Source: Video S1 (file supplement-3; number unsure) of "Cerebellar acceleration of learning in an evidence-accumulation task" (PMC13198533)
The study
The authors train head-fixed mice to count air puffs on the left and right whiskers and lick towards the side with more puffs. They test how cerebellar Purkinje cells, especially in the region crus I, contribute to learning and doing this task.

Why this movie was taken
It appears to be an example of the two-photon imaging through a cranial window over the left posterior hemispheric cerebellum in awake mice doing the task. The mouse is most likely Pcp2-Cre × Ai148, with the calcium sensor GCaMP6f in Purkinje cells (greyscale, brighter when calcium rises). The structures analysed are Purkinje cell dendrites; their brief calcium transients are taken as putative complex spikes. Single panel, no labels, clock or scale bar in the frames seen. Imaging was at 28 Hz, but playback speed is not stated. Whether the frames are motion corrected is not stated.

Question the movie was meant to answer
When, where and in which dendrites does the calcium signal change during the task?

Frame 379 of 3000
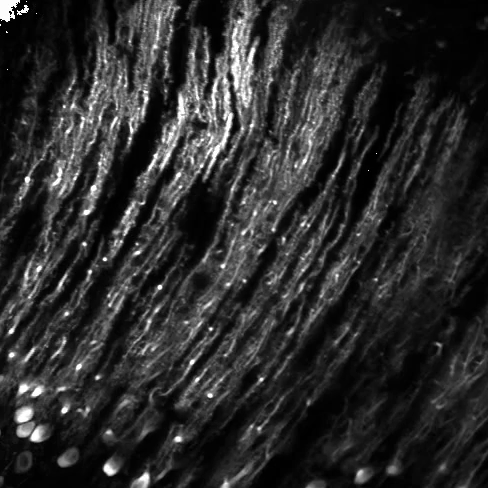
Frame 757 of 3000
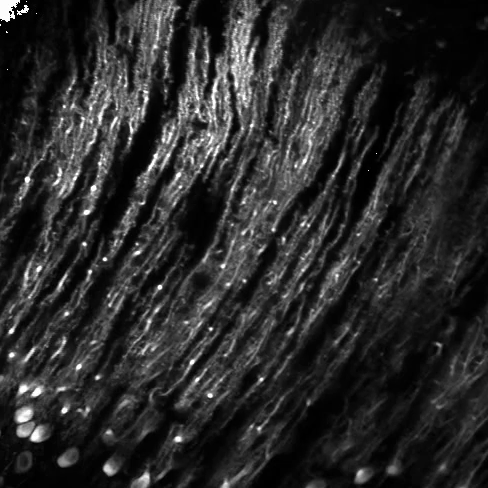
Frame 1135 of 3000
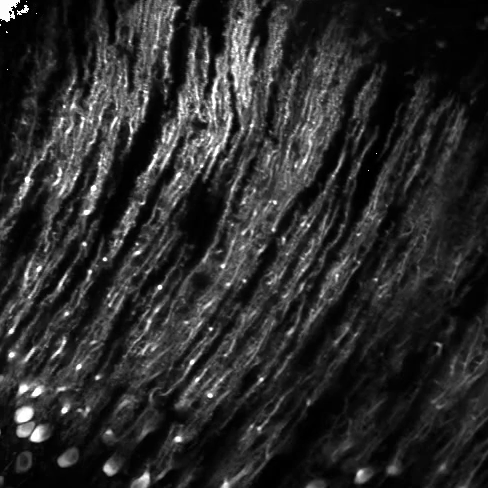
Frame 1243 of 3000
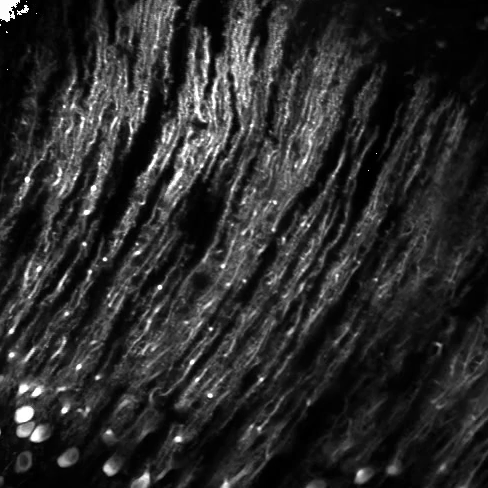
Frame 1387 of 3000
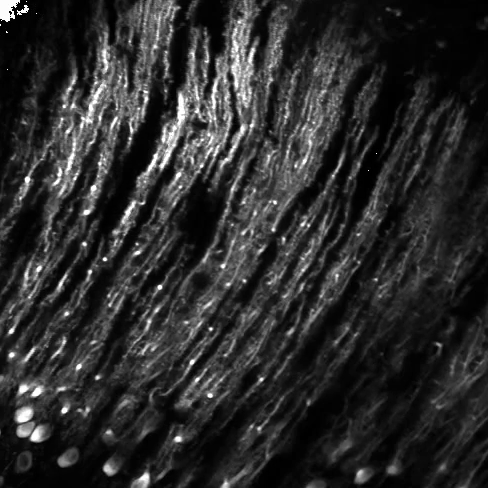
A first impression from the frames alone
Regional volleys may follow a preferred order: far side first, long-gap region tens of frames later. Read together, the notes suggest a repeated order that no single note states. Far-side groups fire near 106, 866, 1756 and 2221. The long-gap or neighbouring region follows near 136, 901, 1796 and 2271-2286, about 30 to 65 frames later. The 1176 to 1211 pair runs the other way, and with so many events the order may be chance. If real, separate olivary groups could be engaged in sequence, for example by successive puffs, a delay and then a lick, or by licking rhythm. The order comes from the recorded event frames; the cause is inference, since no task marker is shown.

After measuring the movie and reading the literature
Right-side volleys may precede left, only four examples
In one mouse cerebellum movie, bands of Purkinje cell dendrites on the right and left light up in separate volleys, and the largest right-side volleys are followed by left-side activity more often than shuffled timing gives, but this rests on four examples and is absent from the rest of the movie.

The decisive test, alignment to puffs and licks, cannot be run: the movie carries no markers, and the only other movie is behaviour video. The held-out test I could run came out against a general order.

Purkinje dendrites receive climbing fibres in parasagittal strips, and neighbours tend to fire together. The first reader proposed that right-hand ("far") dendrites lead those around the long dark gap by 30-65 frames.

The zones and volleys are real. I segmented 189 dendrite-like regions; correlation falls from 0.15 between neighbours to near zero at 200 px, and split halves of each zone correlate 0.53-0.63. The image is stable. All four named far volleys are strong (36-56% of regions, mean 3.7%), and three of four named followers exceed the gap zone's usual rate; 1796 does not. Opposite-order volleys occur too: left at 2186 before far 2221, and far 2321 after left 2286.

Evidence against a general order: without the four windows the lead vanishes in four of four zone pairs; rank-based traces show none; at a low threshold only 10 of 31 far volleys are followed, fewer than the null 12.5. In the second half both directions are alike. The held-out test is weak, finding an injected lag after half the volleys only 42% of the time.

Evidence for an order among the largest volleys: when shifted traces also choose their best four, the real score is rarely matched (p 0.000-0.003). With any lag window and either direction allowed, p is below 0.01 in three zone pairs and 0.042 in the fourth; forward exceeds reverse at p 0.012-0.080. This lowered my earlier view that hand-picking explains everything. It still rests on four volleys, and zones and number were taken from the same movie.

I think zones responding to successive task or movement events is the likeliest reading (about 50%), chance next (about 35%). That is inference; cause and mechanism, including separate olivary groups, are untested. Nothing here extends beyond this field of view.

The source paper sorts dendrites by event tuning (Figure 4) but I found no zone map or lag. Different timing by zone is known in crus II (PMC6844646) and zonal co-activation in crus I (PMC7773552). At most this is a new case of a known kind.

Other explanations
1. Independent zonal volleys, the order a chance result in a short record: about 35%. For: held-out and rank tests null in 4 of 4 zone pairs; two-sided a check asymmetry never below p 0.1. Against: selection-matched and window-corrected nulls. My first draft gave this 75%; those tests lower it.
2. Shared bouts of high activity with zones taking turns in either direction (left 2186, far 2221, left 2286, far 2321, left 2366): about 10%. For: that one run. Against: no rhythm in zone autocorrelations; 0 of 90 local shifts match, though local shifts control only slow bouts.
3. A fixed far-to-left sequence on most far volleys, or a lick rhythm: about 5%. Against: 10 of 31 at threshold 0.15, below the null 12.5; lags vary 30-65 frames.
4. Motion, focus, bleaching or splice artefact: very unlikely. Events are dendrite-shaped, confined to zones, and fall to 0.36 of peak in one sample.

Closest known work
Nearest: PMC6844646 (passages read), crus II in a go/no-go task: early increases (0-0.5 s) in all compartments and secondary increases (0.5-1 s) in medial ones. Same: zones differ in timing within a trial. Differs: cue-aligned, crus II, shorter lag.
PMC7773552 (passages read), crus I: alternating parasagittal zones of co-activated complex spikes, also in spontaneous activity. Differs: responses within 0-250 ms of a cue; no order between zones in what I read.
PMC10531405 (passages read): compartment-wise climbing-fibre components and synchrony in crus II; no unaligned zone lag in what I read.
PMC6105309 (passages read): same task and lab, dendritic error signals; no zone order in what I read.
Left as new: only a possible 30-65 frame far-to-left lag after the largest volleys in crus I, from four examples.

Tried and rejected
Zones from two, three and four spectral clusters plus a hand-drawn gap zone; onset and dF/F versions; five thresholds; halves of the movie. Simple selection of pairs as the whole explanation: not sufficient, because shifted traces picking their own best four rarely match. Consistent sequence over all volleys: not supported. Rhythm: none in autocorrelation. Maximum over lag windows, whole trace: p 0.027 and 0.020, which favours some lag. Time base: no clock; no consecutive pair identical in 600 decoded samples, so I could not confirm about 500 distinct frames. Event-aligned test: cannot be run, no markers.

